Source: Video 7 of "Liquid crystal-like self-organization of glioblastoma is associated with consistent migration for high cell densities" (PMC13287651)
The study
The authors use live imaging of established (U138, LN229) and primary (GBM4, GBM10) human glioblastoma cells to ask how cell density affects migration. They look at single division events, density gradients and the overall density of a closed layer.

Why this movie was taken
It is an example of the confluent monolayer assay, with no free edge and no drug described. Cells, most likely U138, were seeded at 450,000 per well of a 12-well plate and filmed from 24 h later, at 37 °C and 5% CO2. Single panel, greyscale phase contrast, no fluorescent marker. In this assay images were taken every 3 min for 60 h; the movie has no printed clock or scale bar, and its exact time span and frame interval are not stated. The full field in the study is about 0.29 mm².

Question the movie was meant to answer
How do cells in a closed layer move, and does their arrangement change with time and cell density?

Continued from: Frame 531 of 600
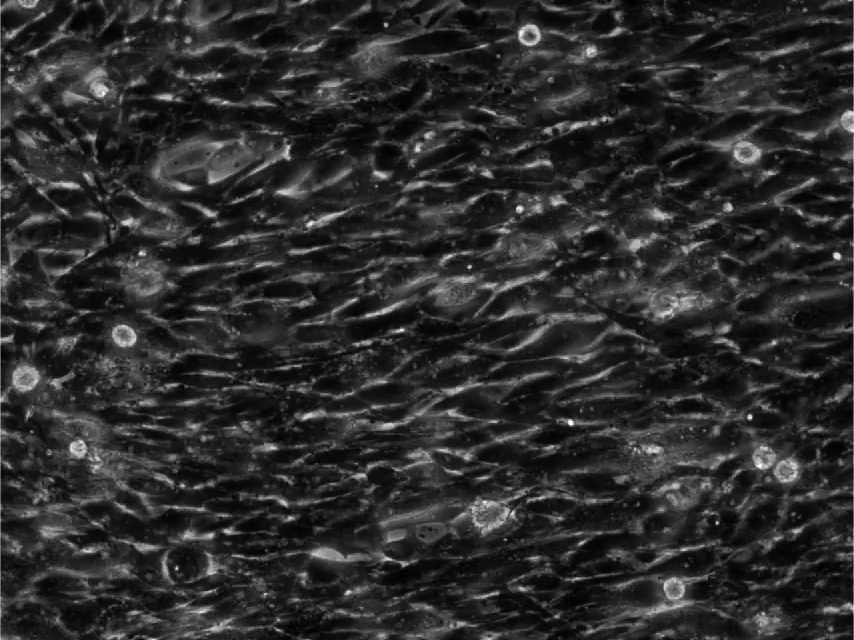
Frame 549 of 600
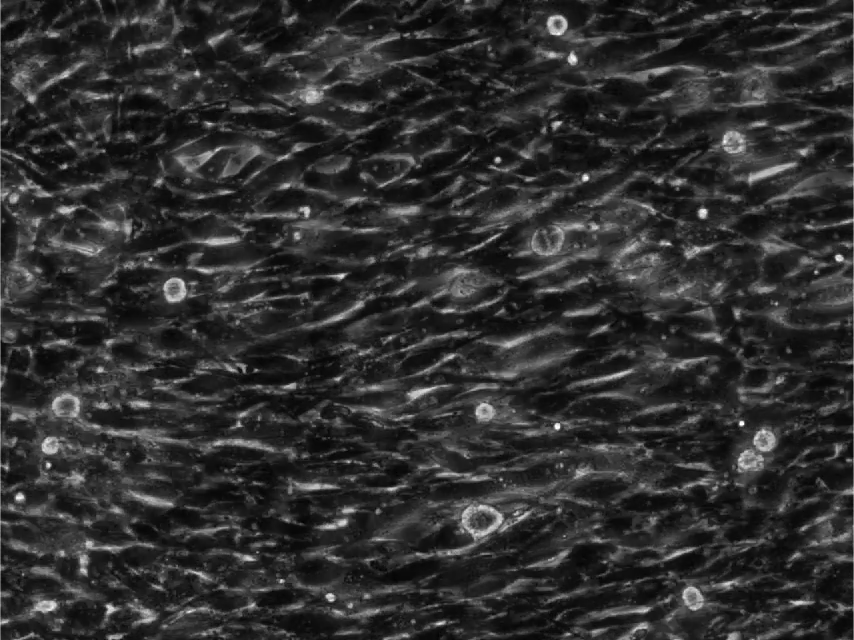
The sheet keeps its axis while cells lose and regain their grip at very different rates. In the close-up, a round cell travels past several cell bodies, first toward the upper-left region and then along the stream, without spreading. It is probably weakly anchored on top of the layer. Its left-hand neighbour briefly trails a tail and turns irregular, as if still tethered, before rounding again.

The large lobed cell on the right flattens quickly, consistent with daughters respreading, and nearby another large cell has rounded with a plate across the stream. Rounding need not mean division, however: the central granular cell contracts into a bright sphere, then respreads with no visible split.

The crumpled body lower down smooths into a rounded, bright-rimmed cell, so my reading of it as probable death now looks weak; contraction, perhaps before mitosis, fits better. The sharp-rimmed round form at the lower left disappears, suggesting a transient vacuole or a swollen cell collapsing.

Upper-left crossings thin, but steep dark cells now cross the right-hand stream.

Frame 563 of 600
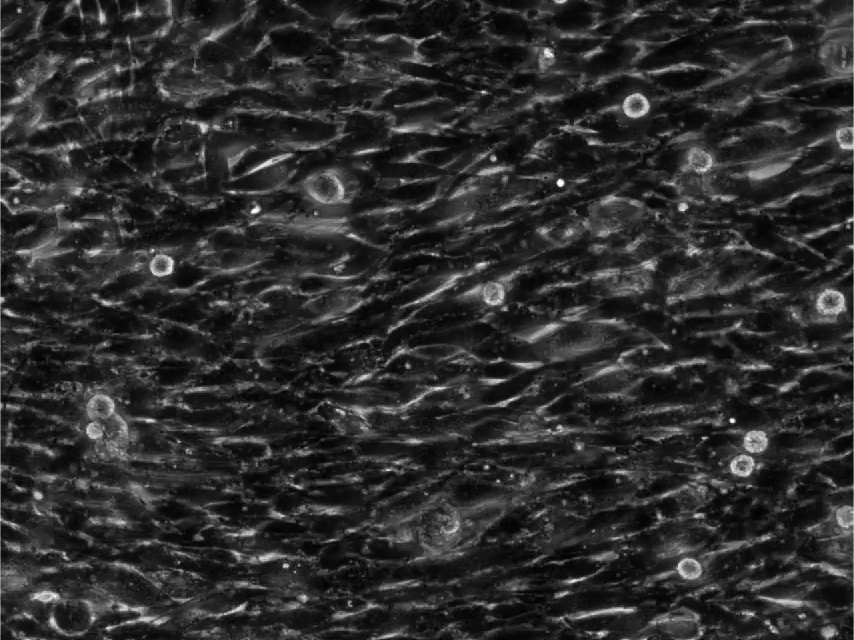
The sheet goes on dividing within its stream, with mitotic entry and exit now following different tempos. In the close-up, the plate-bearing cell at the left edge quickly becomes two bodies lying along the stream, which then blend in. Near the top, a plate across a dark, barely rounded cell gives way to two parallel bars, probably anaphase chromosomes, again separating along the local axis.

Meanwhile two broad cells in the close-up contract into spheres. Their edges are briefly spiky, consistent with cortical tension building while blebs or retraction fibres clear; both stay round and undivided. The central granular cell rounds again too, so its earlier contraction was not a completed division.

The bright-rimmed lower cell abruptly flattens into a broad, granular form without a visible split, arguing against both death and confirmed mitosis. A sharp-rimmed form now sits near the lower-left corner, but several cell widths from the one that vanished, so it is more likely a separate vacuole or swollen cell than the same one recurring. Off-axis cells remain few at the upper left.

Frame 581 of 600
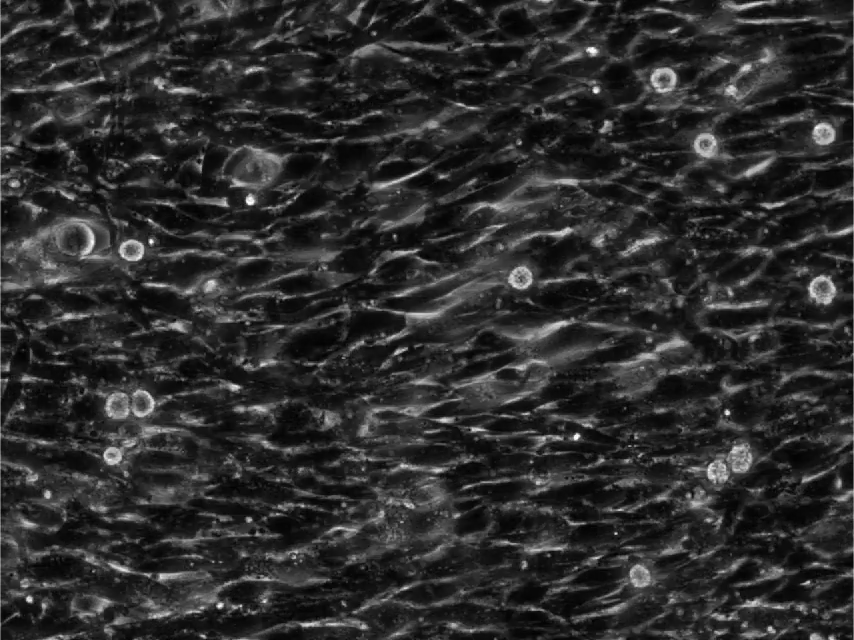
The sheet is now exchanging mitotic and contracted cells while its stream hardly changes direction. A two-barred cell near the top right turns ruffled and soon blends in, which fits late anaphase and exit; it is not the dividing cell followed earlier, which lay farther left. The large rounded cell left of centre, which had carried a plate, splits into two adjoining bright bodies and flattens, so here the division itself can be seen. Closer to the left edge, a broad cell gathers into a sphere inside a wide margin. This is probably cortical contraction at mitotic entry, but no plate confirms it.

At the left, the ruffled form beside an existing sphere contracts into a second one, so paired spheres are not always fresh daughters. In the close-up, the central round cell drifts slightly without spreading, while the one near the right edge briefly roughens and rounds again. Such cells, like the far-right pair, probably grip weakly above the layer, where crowding may deny them space to respread. The lower granular cell fades into the sheet without a visible split.

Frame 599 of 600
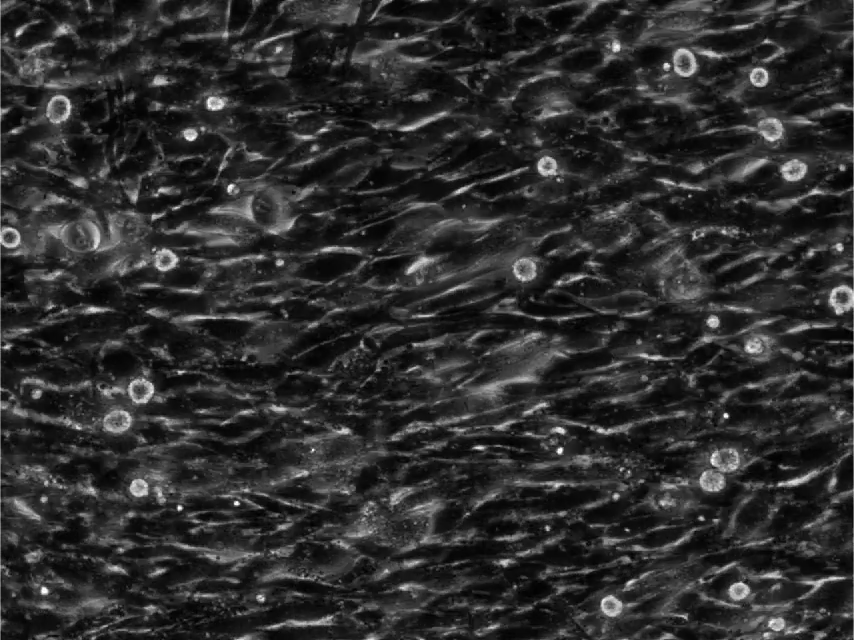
The layer ends this recording still dividing and holding one dominant axis, while more rounded cells sit unspread over it. Mitotic exit stays quick: the broad rounded cell above left of centre becomes two small bodies that soon blend in. Near the top edge, a plate-like bar across the stream is followed by two bodies along it, again favouring division along neighbours' axes.

In the close-up, one sphere turns angular, sends out a short process, then rounds without splitting, as if briefly regaining grip. Another drifts inward, and both persistent pairs rotate, so weak anchorage fits them.

The left-edge sphere inside a wide margin keeps its crescent rim without a plate or split, so a vacuole or engulfed cell now fits better than mitotic entry.

Steep dark cells take up more of the upper left again and reach the top edge, so order there is reversible. The crowded layer stays mobile rather than jammed: cells move more than twice as far along the axis as across it, in narrow files heading opposite ways in equal shares. These are short-lived counter-moving streams of a cell or two, with almost no net flow.

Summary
Glioblastoma cells in this closed layer probably move by pulling on the dish and sliding past neighbours, while division keeps adding cells. Only frame numbers are certain: 600 frames span 30 h if every 3-min image was kept, or 60 h if every second one was. The sister confluent movies also have 600 frames, half of the 1,200 images expected in 60 h, which favours the longer span.

At frame 1 the sheet is a patchwork, with spindle-shaped cells aligned in some regions and polygonal or steep cells on the left. A nematic order score (1 means one shared axis) climbs from about 0.5 at frame 1 to 0.7 at 141, 0.8 at 255 and 0.9 by 405, then holds. Mitotic cells round up, divide and respread throughout, yet the axis survives. From about frame 435 unspread round cells become more numerous. Steep cells in the upper left recede to frame 473, then return and recede, and are back at 599, so that conflict never fully resolves. Elongated cells probably align because they pack best side by side, with division tightening the fit.

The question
The movie answers this largely for time, and little for density. Cells never jam. As the axis forms, motion across it falls by nearly half (about 0.8 to 0.45 pixels per frame), while motion along it falls less (about 1.25 to 0.9 by frame 331) and then recovers slightly; striped texture may exaggerate the difference. At any time about equal shares of the sheet move each way, with almost no net flow. Movement is shared over roughly 120 µm along the axis but only a cell or two across it, and the pattern changes within tens of frames, so these are narrow, short-lived, anti-parallel files rather than broad lasting lanes. Outlines still cannot separate turning from replacement as cells align.

Density remains unresolved. Border spacing across the axis tightens by about a tenth to a seventh, mostly by frame 331, but time and density rise together and cells were not counted. Confluence alone is not enough: the GBM10 layer stays unordered (score about 0.1) and lacks correlated files, whereas the GBM4 layer also orders (about 0.5 to 0.7). In a glioma model, elongated shape favours streams of oppositely moving cells, and higher density favours them over one-way flocks (PMC7244185). Such streams have been seen in glioma explants and in vivo (PMC9232499).

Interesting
1. Round cells accumulate without spreading: detected bright round bodies, including some debris, rise from about 4 per frame to about 12 after frame 480, and some drift or rotate in pairs. Crowding may deny them adhesion, or they may be arrested or dying. The accumulation is fairly certain, its cause is not. Test: a histone reporter with a death dye, and replating of the round cells at low density.

2. Several divisions follow the neighbours' axis (frames 313, 453, 506), although one on the right splits across it (frame 466). Retained adhesions may orient spindles, as adhesion geometry does in other cells (PMC4910015), helping daughters preserve order. Confidence is moderate, since I saw few cases and did not count them. Test: measure spindle angle against local alignment, then repeat on patterned lines and with integrin or LGN–NuMA perturbed.

3. A sphere with a crescent rim sits inside a wider cell margin near the left edge (frames 574–599), without a plate or split. It could be a large vacuole, or one cell inside another, as in entosis. Confidence is low. Test: mix two membrane-labelled populations and image in confocal depth, with and without ROCK inhibition.

